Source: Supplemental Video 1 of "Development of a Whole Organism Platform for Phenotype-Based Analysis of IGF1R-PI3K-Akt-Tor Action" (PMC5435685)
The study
The authors make a transgenic zebrafish line, Tg(igfbp5a:GFP), that labels Na+-K+-ATPase-rich (NaR) cells, the epithelial cells that import calcium from the water. They use living larvae to study how these cells respond to low external calcium and what insulin-like growth factor signalling does in them.

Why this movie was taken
It follows labelled cells in one larva kept in low-calcium water (0.001 mM; normal is 0.2 mM), moved there at 72 hours post fertilization (hpf). Green is GFP driven by igfbp5a regulatory sequence, marking NaR cells; the paper notes that some auto-fluorescence also occurs. Single panel, lateral view centred on the yolk sac region, where NaR cells lie in the skin. The larva is anaesthetised and held in agarose; images were taken hourly on a fluorescence stereo microscope from 72 to 120 hpf. The age in hpf is printed in the frames; no scale bar is given.

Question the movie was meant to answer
What do individual GFP-labelled cells do over 48 h in low-calcium water, and does their number, position or appearance change?

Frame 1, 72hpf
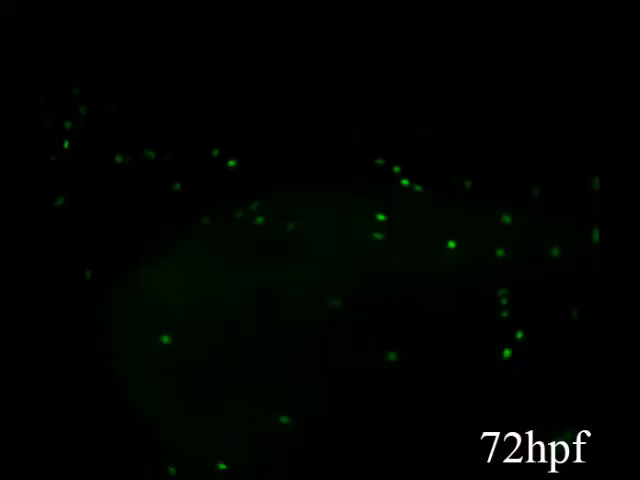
The skin over the yolk of a zebrafish larva contains scattered NaR cells, ionocytes that supply the animal with calcium before its gills take over. From other work, calcium enters each NaR cell through the apical channel Trpv6, is exported basolaterally by a Ca2+-ATPase and Na+/Ca2+ exchanger, and so reaches the blood. These cells also make Igfbp5a, a secreted protein that binds IGFs and can adjust how much reaches their receptor. In normal calcium, NaR cells are largely non-dividing with low Akt–Tor activity; calcium shortage is known to raise IGF1R–PI3K–Akt–Tor signalling in them and push them back into the cell cycle. The movie tests whether individual cells then divide, move or change over 48 h at 200-fold less calcium.

At 72 hpf the larva has just been transferred, so this is effectively the baseline. Roughly forty GFP-positive cells are visible, most of them separate, over the yolk, its extension and the neighbouring body, with a few short rows or close pairs. Their GFP varies, probably through reporter level as well as focus on a curved surface. The faint diffuse yolk glow is probably autofluorescence. Close neighbours here need not be sisters; only tracking can show division.

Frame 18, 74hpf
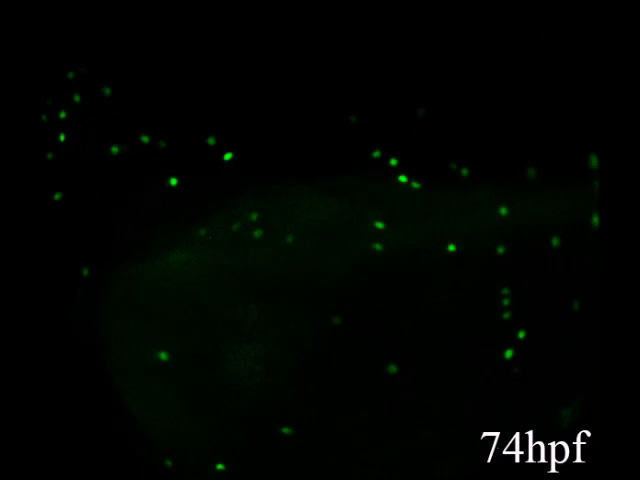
The NaR cells have not visibly divided after two hours in low calcium. Nearly every cell can be matched to its 72 hpf counterpart, and the row beside the yolk extension and the short column below it keep their members and order. This fits a population still at the signalling stage. Calcium shortage may already be raising IGF–Akt–Tor activity, but this reporter does not show that, and a cell leaving quiescence needs many hours to grow and copy its DNA before it divides.

Between 73 and 74 hpf, cells toward the head shift away from the yolk while those on the yolk shift the other way. Because neighbours move together, the larva or its yolk has probably changed posture, carrying the skin along, rather than cells migrating.

Several head-side cells also look brighter, and faint ones become clear, while some yolk cells do not brighten. An abrupt, regional change suggests better focus there more than igfbp5a induction, though some GFP accumulation remains possible.

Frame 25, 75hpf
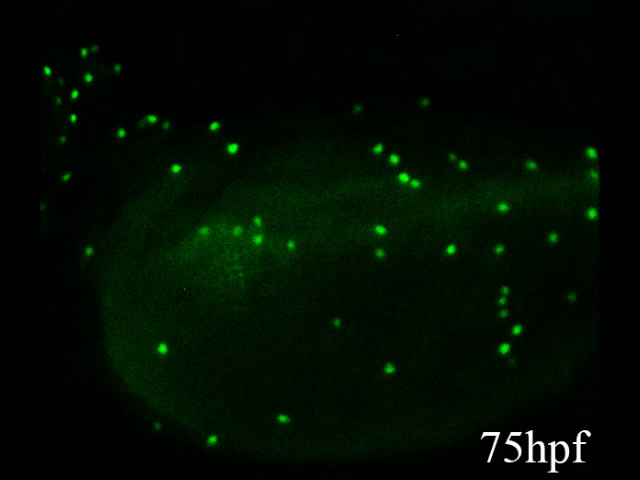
The NaR cells remain undivided three hours into calcium shortage. The row of four beside the yolk extension and the column below it keep their members and order, consistent with cells still in the signalling and growth phase before division, though this reporter does not show IGF–Akt–Tor activity.

Head-side cells shift dorsally together, the lowest yolk cells also rise, and those on the upper yolk move slightly ventrally. Such coordinated regional shifts suggest that the body or yolk has tilted or deformed beneath the skin.

About 55 labelled cells can now be counted against roughly forty at 72 hpf, but this is not proliferation. The diffuse yolk glow rises about five-fold in the same hour and nearly every cell brightens with it, so exposure or focus has unmasked weakly labelled cells, and the shift brings at least one more into view at the head-side edge. About 55 is therefore the better starting number; some igfbp5a induction cannot be excluded. A faint spot touching one head-side cell is probably such a weakly labelled or deeper neighbour, because weak signal already lay between these cells at 72–74 hpf and the bright cell is neither smaller nor dimmer.

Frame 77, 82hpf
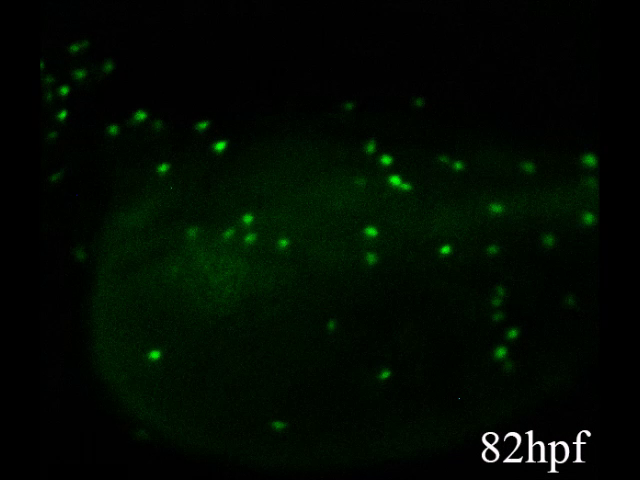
Most NaR cells still have not divided after ten hours in low calcium: the row of four beside the yolk extension and the column below it remain intact, and no cell has clearly become two. This still fits cells preparing to re-enter the cycle, though the reporter cannot show growth or DNA synthesis.

The population is nevertheless not static. A faint GFP-positive spot appears at about 80 hpf on the head side of the row of four and persists. It lies apart from them and none is lost, so it is probably a cell newly switching on igfbp5a, perhaps a differentiating NaR cell, rather than a daughter; a cell rising into focus is also possible. Meanwhile, a bright cell on the ventral yolk margin vanishes between 79 and 80 hpf. Its neighbours on either side, one of them farther out on the margin, stay visible and in place, so it was more likely shed or died than turned out of view, although no marker shows which.

The diffuse yolk glow shifts ventrally relative to the overlying NaR cells, supporting an internal autofluorescent source beneath the skin.

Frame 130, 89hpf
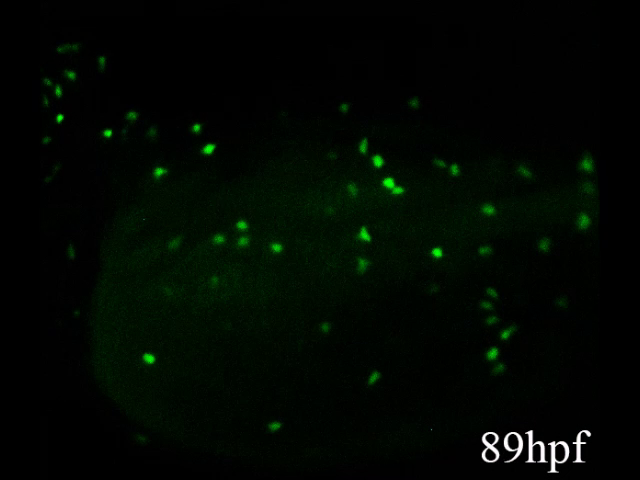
The labelled NaR population is gaining weakly GFP-positive cells, but I see no clear division after 17 hours in low calcium. The faint cell beside the row of four becomes distinct while the yolk glow fades, strengthening the earlier reading that it is newly switching on igfbp5a. Several more faint spots emerge over the yolk, including one below the cluster of four by about 86 hpf. Starting dim and separate from intact bright cells, they are probably differentiating NaR cells accumulating GFP rather than daughters, although the falling glow and sharper focus may simply unmask some of them.

Established cells persist: the row of four and the six-cell ventral column keep their members. The dim cell headward of the cluster gradually moves about one cell width farther from it, through local skin stretch or limited migration. A few cells become angular or elongated, notably the pair ventral to the row of four, perhaps reshaping against neighbouring skin cells; shape alone does not indicate mitosis.

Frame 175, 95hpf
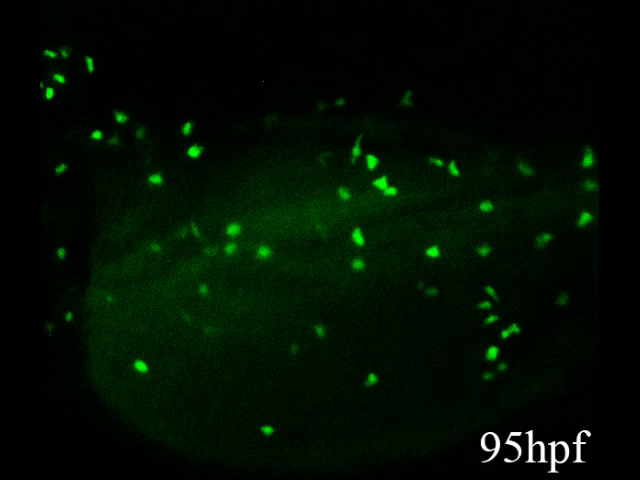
NaR cells now give the first convincing evidence of division, from about 18 hours into low calcium, and two cells divide in the same hour. At 90 hpf the lowest cell of the ventral column is replaced by two small spots, which separate by about a cell width by 95 hpf while the column's other members remain. Also at 90 hpf, the dim cell headward of the cluster of four, drawn out at 89 hpf, becomes two, which lie well apart by 93 hpf. Dorsal to the yolk, one cell is stretched from 90 to 93 hpf and resolves into two by 94–95 hpf, and another becomes two-lobed at 94. This delay fits quiescent cells needing hours to grow and copy DNA, probably under IGF–Akt–Tor signalling, though neither mitosis nor signalling is marked here.

The headmost cell of the cluster of four elongates at 92–93 hpf and is replaced at 94 by two much fainter spots about two cell widths apart. It has probably divided and shared its GFP, although the drop in signal is larger than halving alone would give, so spreading or defocus may contribute.

Dim, isolated cells also keep emerging over the yolk, so recruitment probably adds to proliferation. Cells in the row of four become angular or drawn out without losing their order, suggesting reshaping within the skin.

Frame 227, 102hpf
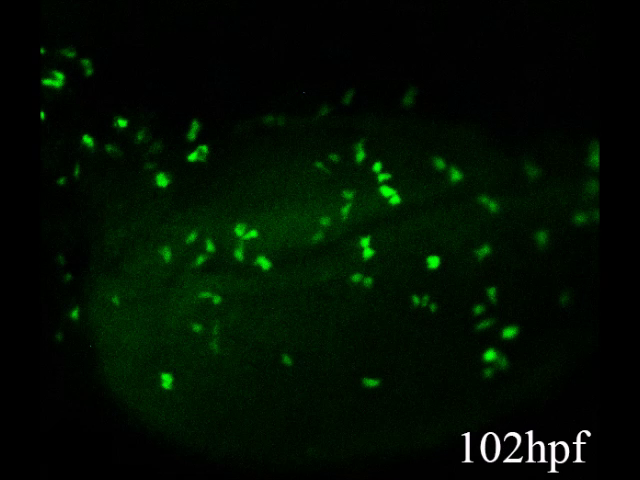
NaR cells have entered a wave of division, 24–29 h into low calcium. The frame labelled 102 hpf repeats the 101 hpf image, so the last hour adds nothing. Near the centre of the yolk, two single cells become pairs at 96 hpf, and both pairs persist. One of these parents is the faint cell that appeared beside the row of four at about 80 hpf, so newly labelled cells can divide within about 16 h. The dorsal cell of the former head-side cluster, large and round at 97 hpf, is replaced by two elongated cells at 98. Ventral to it, a cell stays compact and round through 99 hpf, then becomes two at 100 hpf, as expected if it rounded up for mitosis. At 101 hpf the second member of the row of four is replaced by two bodies, and the bright cell just ventral to the row is constricted into two lobes. The timing is staggered, so each cell probably re-enters the cycle on its own schedule, and daughters stay close, building clusters of calcium-importing cells.

Shape alone is not proof of division, because a two-lobed cell beside the ventral column became compact again.

Gains are partly offset: the ventral-margin cell splits at 96–97 hpf, but only one spot remains at 98 and none by 101 hpf; another yolk cell vanishes between 99 and 100 hpf. Death, shedding or loss from view could explain these.

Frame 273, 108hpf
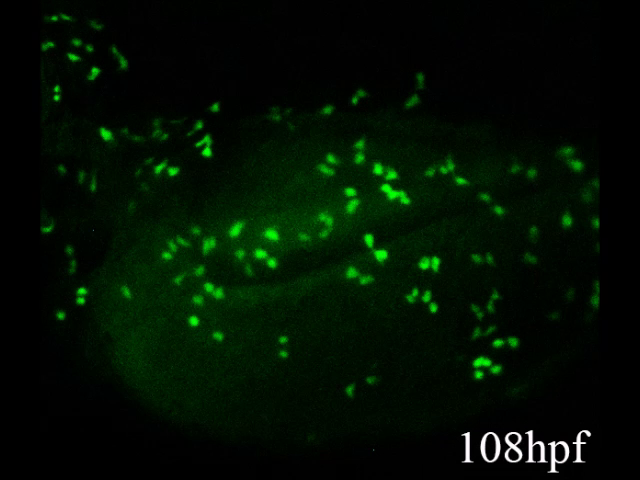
NaR cells continue to divide 30–36 h into low calcium, and the wave now reaches many that had stayed single. A bright cell on the caudal yolk is compact and round through 104 hpf, two-lobed at 105 and a pair by 106. A head-side cell and one above the ventral cluster become two at 105, as does the bright caudal cell of the former cluster of four. A ventral yolk cell that was weakly labelled brightens, is round at 105 hpf and divides by 106.

Some cells now divide a second time. Headward on the yolk, where the first divisions occurred at 90–94 hpf, one probable daughter becomes two at 105, another at 106 and a third at 108. Near the centre of the yolk, a dim pair formed by 98 hpf loses its singles in turn: the ventral member splits at 105–106 and the dorsal one is two-lobed at 107–108. The second cycle therefore takes roughly 7–16 h, shorter than the 18 h or more before the first division, as expected if that first delay included leaving quiescence.

Loss continues: the bright two-lobed cell on the headward ventral yolk is gone by 103 hpf and does not return while neighbours remain visible. It was probably shed or died, possibly around an attempted division.

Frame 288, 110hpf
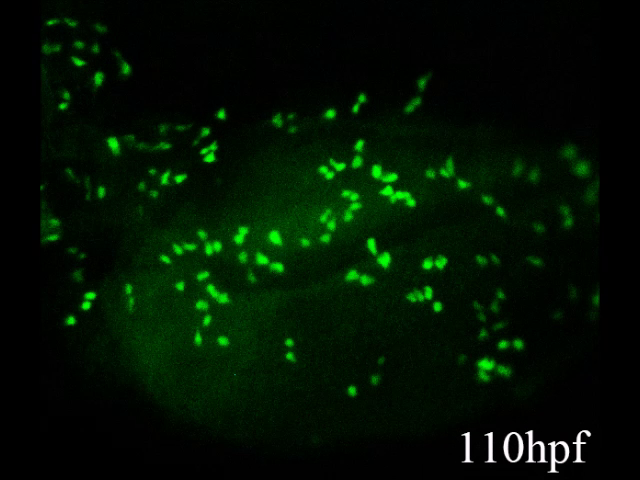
NaR cells are still dividing 36–38 h into low calcium, and several are completing a second division. On the dorsal yolk, a pair becomes four small cells: the upper member is two-lobed at 109 hpf and both are split by 110. These are the daughters of the faint cell that appeared at about 80 hpf and divided at 96; the pair stayed together in every hour between, so one newly labelled cell has produced four after a second cycle of 13–14 h, and the sisters kept nearly the same schedule. One member of the pair just dorsal to them, itself formed at about 97 hpf, also splits, making three, and its sister is bent and elongated.

On the headward ventral yolk, a compact, round cell at 108 hpf becomes notched at 109 and two separate cells by 110. One hourly frame thus catches it partway, and its daughters move more than a cell width apart, probably as neighbouring skin cells rearrange around them.

Weakly labelled headward cells also resolve into pairs, but sharper focus there may reveal daughters formed earlier. No established cell is clearly lost.

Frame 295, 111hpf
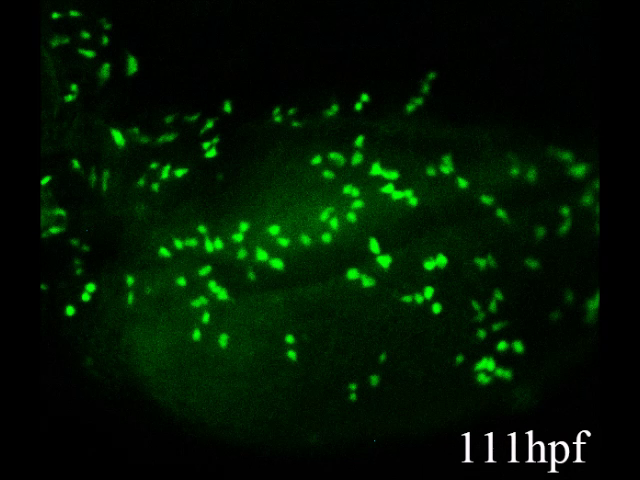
NaR cells keep dividing 38–39 h into low calcium. On the ventral yolk, the lowest labelled cell, compact and round at 110 hpf, is now two smaller, separate cells. It lies isolated and can be traced back to a single cell that elongated from 97 hpf and became a pair by 103, so this is a repeat division about 8 h after the sisters became separate; its sister has not yet divided. A bright elongated cell on the mid-yolk has likewise become two, fitting completion of a division already under way. A weakly labelled head-side cell also resolves into a pair, although better focus could contribute there.

At the dorsal edge, the upper member of a close pair splits and the lower is two-lobed, leaving a short row of three or four. This pair came from a cell that became two-lobed at 94 hpf, so it too is entering a second round.

The two dorsal-yolk daughters that separated at 110 hpf open by a further cell width, probably as the skin rearranges around them. Head-side cells instead shift dorsally as a group while most yolk cells barely move, so a posture change is likelier than migration. No established cell is clearly lost.

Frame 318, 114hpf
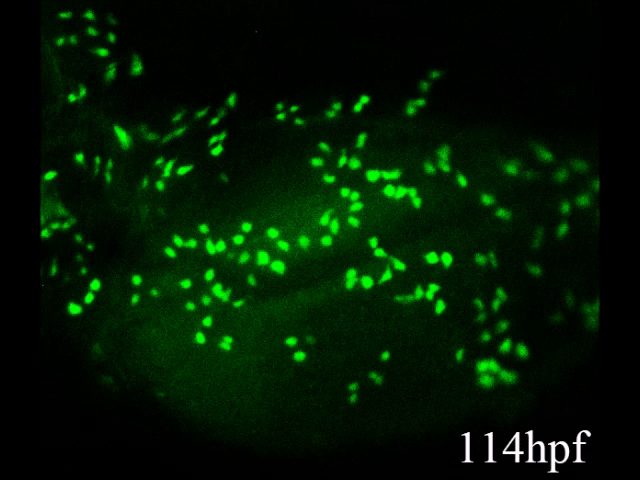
NaR cells keep dividing 39–42 h into calcium shortage, and the clustering of divisions now has a visible basis in ancestry. On the mid-yolk, a large compact cell becomes two touching cells at 113 hpf, which spread into angular, separated cells by 114. The elongated cell beside it also resolves into two by 114. These two are sisters: they come from the bright cell just ventral to the row of four, which was single at 100 hpf and two from 101. Their second cycle took 12–13 h and they finished within an hour of each other, so inherited timing can explain this synchrony, although a shared local signal could add to it. One member of the neighbouring pair, formed at 96 hpf, also divides at 113, about 17 h after its birth, so cycle length varies between lineages.

Two further divisions finish over several frames. On the dorsal yolk, an elongated cell turns two-lobed at 112 hpf, splits at 113, and its daughters lie more than a cell width apart by 114. A weakly labelled head-side yolk cell follows a similar course. Such rapid separation probably reflects surrounding skin cells moving between daughters, perhaps with some NaR-cell motility.

A faint cell beside a ventral pair grows clearer, so late recruitment remains possible. Caudal cells also reposition, but blur prevents counting divisions there. I see no clear loss.

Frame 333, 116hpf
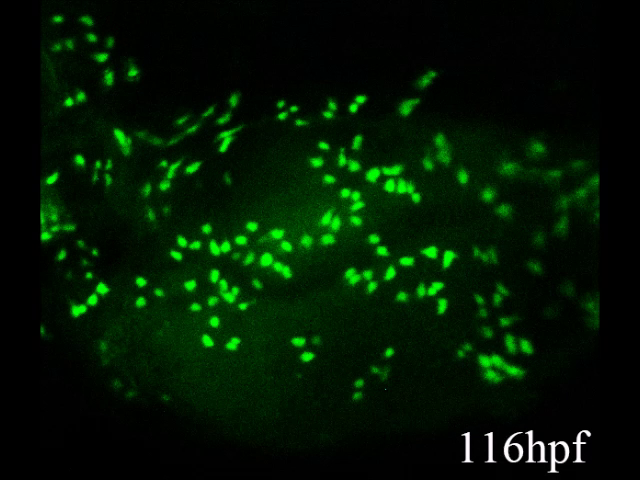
NaR cells are still dividing 42–44 h into calcium shortage, again largely among relatives. On the mid-yolk, a large compact cell becomes two-lobed at 115 hpf and two touching cells by 116; it is one of two sisters born when the bright caudal cell of the original cluster divided at 105, so its second cycle took 10–11 h. A round cell in the cluster caudal to it splits by 115, two hours after its sister, and its daughters are clearly apart an hour later. A single cell near the caudal ventral cluster becomes a pair only at 116. On the head side, two adjacent elongated cells each resolve into two spots at 116, another near-synchronous set that suggests sisters or a shared local cue.

Between divisions, cells change shape. In the mid-yolk chain, the four cells born at 113–114 hpf, drawn out toward one another at first, shorten and separate. They probably release the last contact between daughters and settle back into the skin. Nearby, a cell loses its long tail and others turn angular, so shape alone still does not predict division.

Weak head-side cells become clearer, through reporter accumulation or focus. Caudal blur prevents counting there. I see no clear loss.

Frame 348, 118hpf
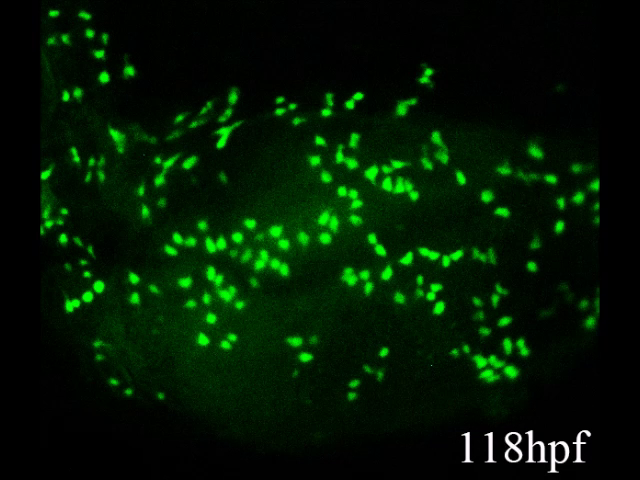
NaR cells are still entering and completing division 44–46 h into calcium shortage, with no sign that the wave is ending. On the mid-yolk, the large compact cell that was single at 116 hpf becomes two touching cells at 117, and both remain at 118. It is the sister of the cell that divided there at 115–116, so this family passes from two cells to four within about two hours. Toward the tail, two neighbouring cells broaden at 117 and form a chain of four by 118. They are the daughters of the bright caudal yolk cell that divided at 105, and both repeat division after about 13 h. Sisters thus tend to keep the same schedule, though a shared local cue may contribute. Just ventral to them, two more cells each appear to resolve into a pair.

Two adjacent cells in the ventral head-side row lose their angular outlines and become smoothly round by 118 hpf. They have probably rounded up for mitosis together, but neither has divided yet.

Many caudal, head-edge and ventral-margin cells become distinct at 117 hpf across whole regions, so better focus, rather than sudden proliferation or igfbp5a induction, explains most of that gain. I see no clear loss.

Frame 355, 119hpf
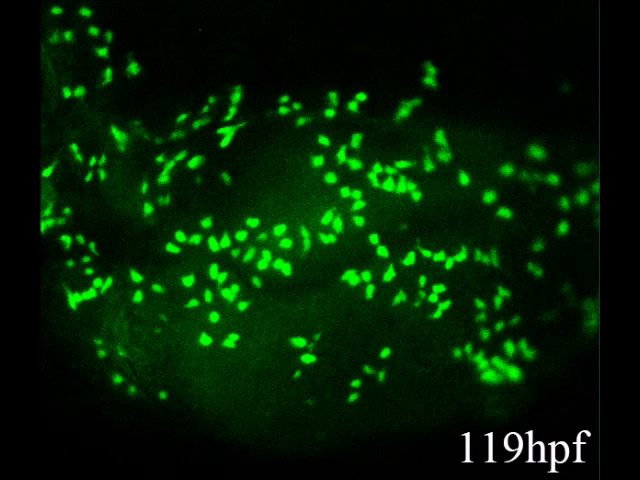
NaR cells are still dividing 46–47 h into calcium shortage, and the two cells that rounded up in the ventral head-side row now support the mitosis reading. The more dorsal one is replaced by two smaller bodies. Its neighbour has lost its roundness and lengthened against the adjoining cells, so its division is less certain.

On the mid-yolk, a compact cell becomes two-lobed, and at the head-side end of the dorsal cluster a large cell resolves into two. A single cell above the caudal ventral cluster is replaced by two smaller, separated ones, and a bright cell headward of that cluster becomes a drawn-out, two-lobed pair, probably late in division.

One mid-yolk cell instead stretches into a thin strip, which could be division or squeezing between skin cells. A nearby ventral pair draws together rather than apart, so spacing between neighbours is reversible. Caudal blur merges cells, preventing reliable counts there. I see no clear loss.

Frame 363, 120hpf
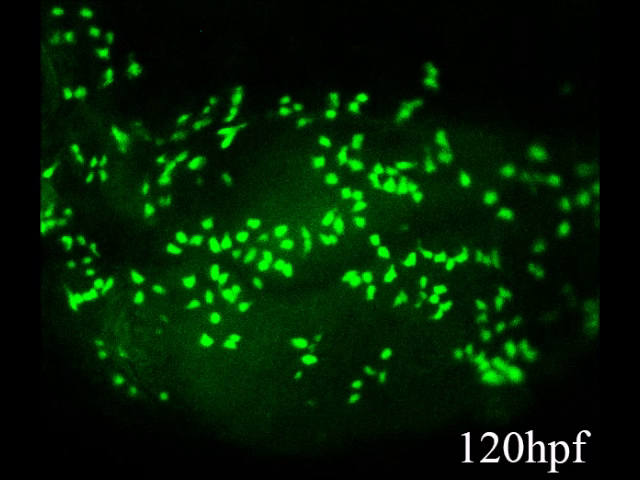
The last frame reports nothing new about the NaR cells: it repeats the 119 hpf image, shifted very slightly and matching it down to the background grain. Cells caught in transient states, such as the two-lobed mid-yolk cell and the thin strip, therefore keep their outlines because no time has passed, not because division, loss or reshaping stopped. Whether the wave was still running at 120 hpf is unknown; cells were dividing up to 119.

The last independent view, after 47 h of calcium shortage, shows roughly 200 labelled cells, against about 55 once the image became bright enough to count them at 75 hpf. Division explains much of this gain, and the clearest families each went from one cell to four through two rounds. Recruitment of newly labelled cells and better focus add some. More NaR cells should raise calcium uptake capacity, though uptake is not measured here.

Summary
NaR cells in the larval skin take up calcium from the water. From other work, calcium shortage lets the protease Papp-aa cut Igfbp5a, freeing IGF to raise IGF1R–PI3K–Akt–Tor signalling and return these quiescent cells to the cell cycle (PMC7185994). Here, about 55 labelled cells lay scattered over the yolk and nearby body once the image was bright enough to count them, at 75 hpf. For roughly 18 h few changed except by position, shape and brightness, while weakly labelled cells emerged from about 80 hpf, probably newly expressing igfbp5a. The first convincing divisions came at 90 hpf. From 96 hpf single cells became pairs in a staggered wave, some after rounding up, and from about 105 hpf daughters divided again. Daughters mostly stayed near one another, so chains and clusters formed, and a few cells disappeared, mainly before 104 hpf. By 119 hpf roughly 200 cells were labelled. More NaR cells should increase calcium uptake, although neither uptake nor signalling was measured.

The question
The movie answers much of it. Number rises about four-fold (about 55 at 75 hpf, 90 at 101, 130 at 108, 200 at 119), and division is a major source: cells are replaced by pairs at 90, 96, 100, 105, 110 and 113 hpf, and several isolated families can be followed from one cell to four. Their second cycle lasts about 8–19 h, often 11–14 h. How much comes from recruitment or improving focus is unresolved, and ancestry is uncertain in crowded regions. Position changes modestly: daughters can separate by a cell width or more, but most shifts are shared by neighbours and fit posture or skin movement. Cells become angular, elongated, round or two-lobed. GFP looks brighter, but yolk glow rises too. The 102 and 120 hpf frames repeat the images before them, so those hours are not sampled. With one larva and no normal-calcium control, the movie alone cannot attribute these changes to low calcium; in other work, NaR cells in normal calcium stay single (PMC6764821).

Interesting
1. Neighbours often divide within an hour or two, and several traced sets are sisters: 96 then 109–110 hpf, 101 then 113–114, 105 then 115–117, and 105 then 118. Inherited timing may suffice, although a local cue such as IGF freed from Igfbp5a could add to it. Confidence is high that these sets are sisters, low for cause. Multicolour lineage labelling with a cell-cycle reporter, with and without IGF1R inhibition, would compare sisters with unrelated neighbours.

2. Cells need at least 18 h before their first division but often 11–14 h for the second. The difference may be the cost of leaving quiescence. Confidence is moderate, because only a few families are traceable and when each cell left quiescence is unknown. A cell-cycle reporter imaged from transfer, with sisters returned to normal calcium after the first division, would test it.

3. Dim, isolated cells appear from about 80 hpf, before clear division, and at least one gives four cells by 110 hpf, while some bright cells vanish. Recruitment and loss may therefore also set NaR number. Confidence is moderate for recruitment, low for death or shedding. Tracking with a skin-progenitor lineage label and a caspase reporter, alongside normal-calcium siblings, would measure both.

